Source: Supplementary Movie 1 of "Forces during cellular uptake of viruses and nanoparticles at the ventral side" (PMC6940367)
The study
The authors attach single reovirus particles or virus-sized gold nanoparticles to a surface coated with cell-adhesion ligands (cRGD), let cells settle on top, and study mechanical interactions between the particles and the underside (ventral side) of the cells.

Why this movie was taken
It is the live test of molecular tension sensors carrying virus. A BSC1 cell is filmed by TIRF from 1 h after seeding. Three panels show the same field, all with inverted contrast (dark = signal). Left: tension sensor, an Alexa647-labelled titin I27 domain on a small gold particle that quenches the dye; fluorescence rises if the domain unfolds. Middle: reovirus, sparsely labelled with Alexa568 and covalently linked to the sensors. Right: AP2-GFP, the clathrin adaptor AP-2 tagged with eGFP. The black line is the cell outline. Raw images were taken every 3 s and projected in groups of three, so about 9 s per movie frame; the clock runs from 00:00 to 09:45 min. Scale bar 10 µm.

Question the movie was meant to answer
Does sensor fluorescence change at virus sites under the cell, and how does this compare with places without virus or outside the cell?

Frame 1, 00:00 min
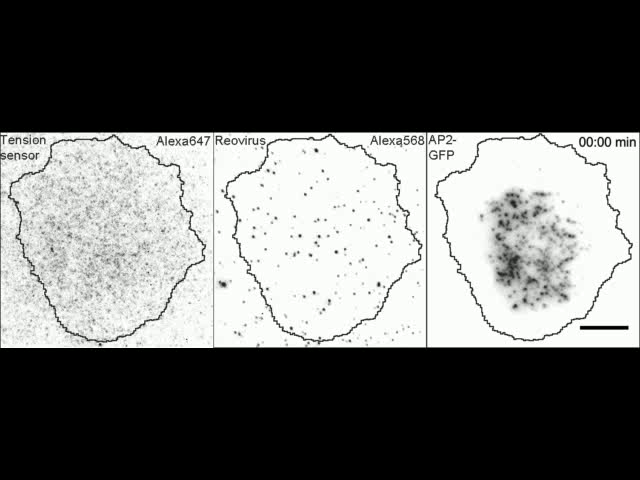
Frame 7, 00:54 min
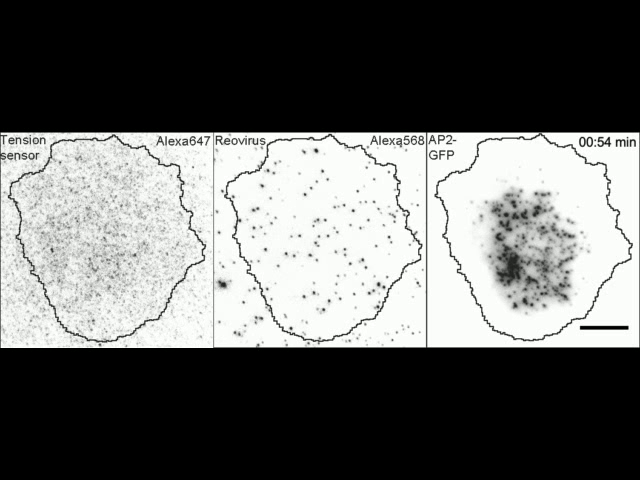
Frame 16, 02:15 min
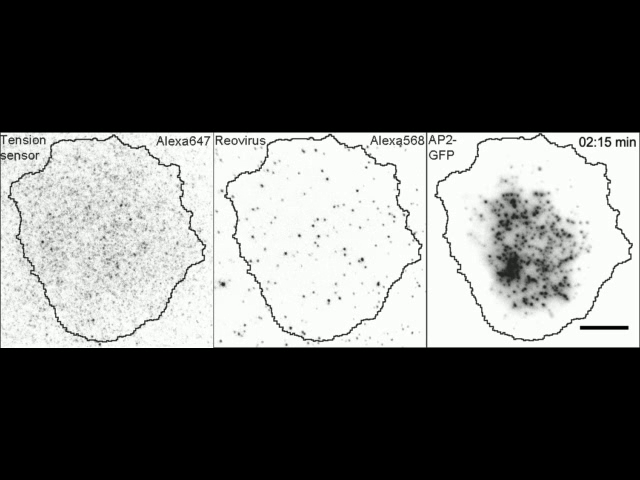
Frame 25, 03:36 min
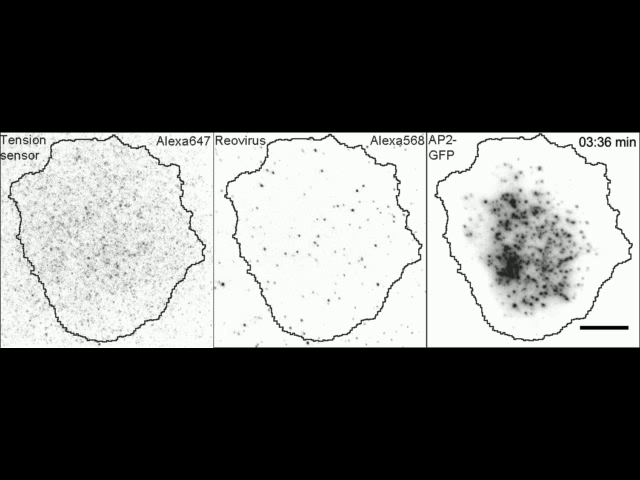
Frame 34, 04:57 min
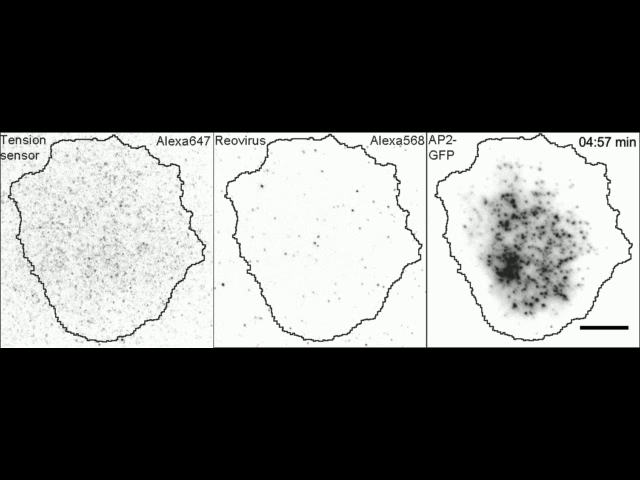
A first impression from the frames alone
A C-shaped AP-2 assembly opens into a ring of puncta that stays in place to the end. The frames show a compact C of AP-2 in the first minute. It separates into puncta by about 02:15, is a small ring roughly 1.5 µm across by about 04:57, and keeps that outline with an AP-2-poor centre to 09:45. A typical BSC1 coated pit lasts about a minute (established), so the site outlives several pits. Inference: coats may repeatedly nucleate around something the membrane cannot bend over, such as an adhesion, an actin core, a cluster of tethered unlabelled particles or a surface defect. Alternatively, one lattice may be fragmenting from its centre with new pits forming at its rim. The background does not predict a ring.

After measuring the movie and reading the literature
Persistent AP-2 ring could be chance spot placement
In one cell, a C of the clathrin adaptor AP-2 evens out into a faint ring that stays put for ten minutes, but about half of simulated cells with randomly placed spots contain a ring as good and as lasting, so it needs no special cause.

Two tests that would decide the cause could not be run: there is no actin, adhesion, integrin or clathrin label, and the raw 3 s frames are not available. What follows concerns one site in one cell.

The structure is in the pixels. On the left flank of the AP-2 patch, above the dense cluster, a C of AP-2 surrounds a dimmer centre in every frame. Centre and diameter (about 1.35 µm) hold in 11 of 11 time windows, with negligible field drift.

The described sequence is only partly right. The C and a weak spot across its mouth are both present from frame 1, and the C persists to about frame 43 (06:18). It then looks rounder because its southern arm dims while the eastern spot holds or brightens; the northeast gap never fills. Early display saturation and later dimming exaggerate the change.

The inference that the background predicts no ring fails. When fitted AP-2 spots were relocated, each keeping its own brightness history, a ring as good and as lasting as the real one appeared in 43 of 80 fully random fields and in 34 of 80 fields with spots moved by up to 4 pixels, using strict thresholds. With thresholds matched to the reconstruction nearly every field had one. So chance suffices, but is not proven: this site is the best of its cell on the persistence score, ranks first in two late windows, and an earlier, poorly calibrated null gave 10.5% for the last window.

Persistence does not single it out either. Its local pattern ends as stable as the patch median, and typical spots in the patch last 342–432 s, while the same measure finds that 48% of 29 peripheral spots last 90 s or less. Of four spots detected on the ring, however, only one persists throughout; three have runs of 72–144 s. That may be crowding, or real turnover, and is why I put chance placement at 70% rather than higher.

No obstacle is seen. There is no labelled reovirus at the centre and only a passing sensor signal; one dim virus under the eastern spot is a coincidence expected at about 31% of positions. Unlabelled particles and adhesions are untested. Neither other movie opened has AP-2.

Plaques that fluctuate, break up or bear pits at their borders are known, as is their anchoring on stiff substrates; plaques were reported essentially absent from BSC1, so the many persistent sites in this one cell are at most a new case of a known kind. Fig. 1 omits AP-2, and no passage or legend read mentions the ring.

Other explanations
1. Repeated coat formation around an obstacle (adhesion, actin core, particle cluster): about 12%. For: stable centre; sectors brighten and dim at different times; three of four ring spots come and go. Against: no reovirus at the centre (-0.1 to 3.0 levels); only a transient sensor rise (to about 16 in frames 25–30, gone by 31–36); chance suffices. One dim reovirus lies under the east punctum, not the centre; about 31% of random positions have one as near, and AP-2 is not enriched at 41 reovirus sites (3.4±3.4 vs 6.6±1.4). Unlabelled particles and adhesions are untested.

2. One C-shaped plaque thinning or fragmenting from its centre: about 15%. For: an initially continuous arc that dims into spots. Against: radius grows little (2.75 to 3.25–3.5 px) and the centre is already poor in frame 1. A C-shaped plaque merely fading in place overlaps the main explanation.

3. Saturation, compression or projection artefact: about 3%. These exaggerate the smooth early C and even late ring, but the outline is in every frame.

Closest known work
Nearest: PMC5511353 (opened): plaques fluctuate in shape, some disassemble into smaller structures, and pits appear around their borders. Same: a persistent coated area resolving into spots. Differs: HeLa, and no micrometre ring in the passages read.
PMC2731173 (opened): pits, hot spots and plaques on adherent surfaces. Same: AP-2/clathrin sites outlasting one pit. Differs: BSC1 pits form in 35–65 s and plaques are essentially absent from BSC1, whereas in this one cell many sites last minutes.
PMC6148028 (opened): αvβ5 anchoring to a stiff substrate keeps plaques long-lived; a blocker of its RGD cleft dissolves them. Differs: HeLa; no ring of coats in the passages read.
PMC10225744 (opened): flat lattices and reticular adhesions; no ring found by keyword.
PMC7070051 (abstract only): clathrin-mediated integrin uptake at podosome rings on RGD membranes, around an actin core; different, viscous system.
Left as new: only that one cell on cRGD shows many minutes-long AP-2 sites in a line said to lack plaques; the ring itself adds nothing beyond chance.

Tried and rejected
First random-puncta null rebuilt the site badly (1–8 vs about 20); its 10.5% for frames 61–66 is reported as evidence against chance but not relied on. Second null over-sharpened the image (R² about 0.89, site 47.6 vs 25.3). Third used the reconstruction's lower thresholds, which favours chance; a check repeats it at the strict real thresholds. The lifetime count in a check (68% in all windows; all six ring positions kept signal) is inflated by dense candidates; replaced by peak matching with a peripheral control. Reovirus or lasting sensor signal at the centre: not found. AP-2 enrichment at reovirus: none. A check was a coding error.

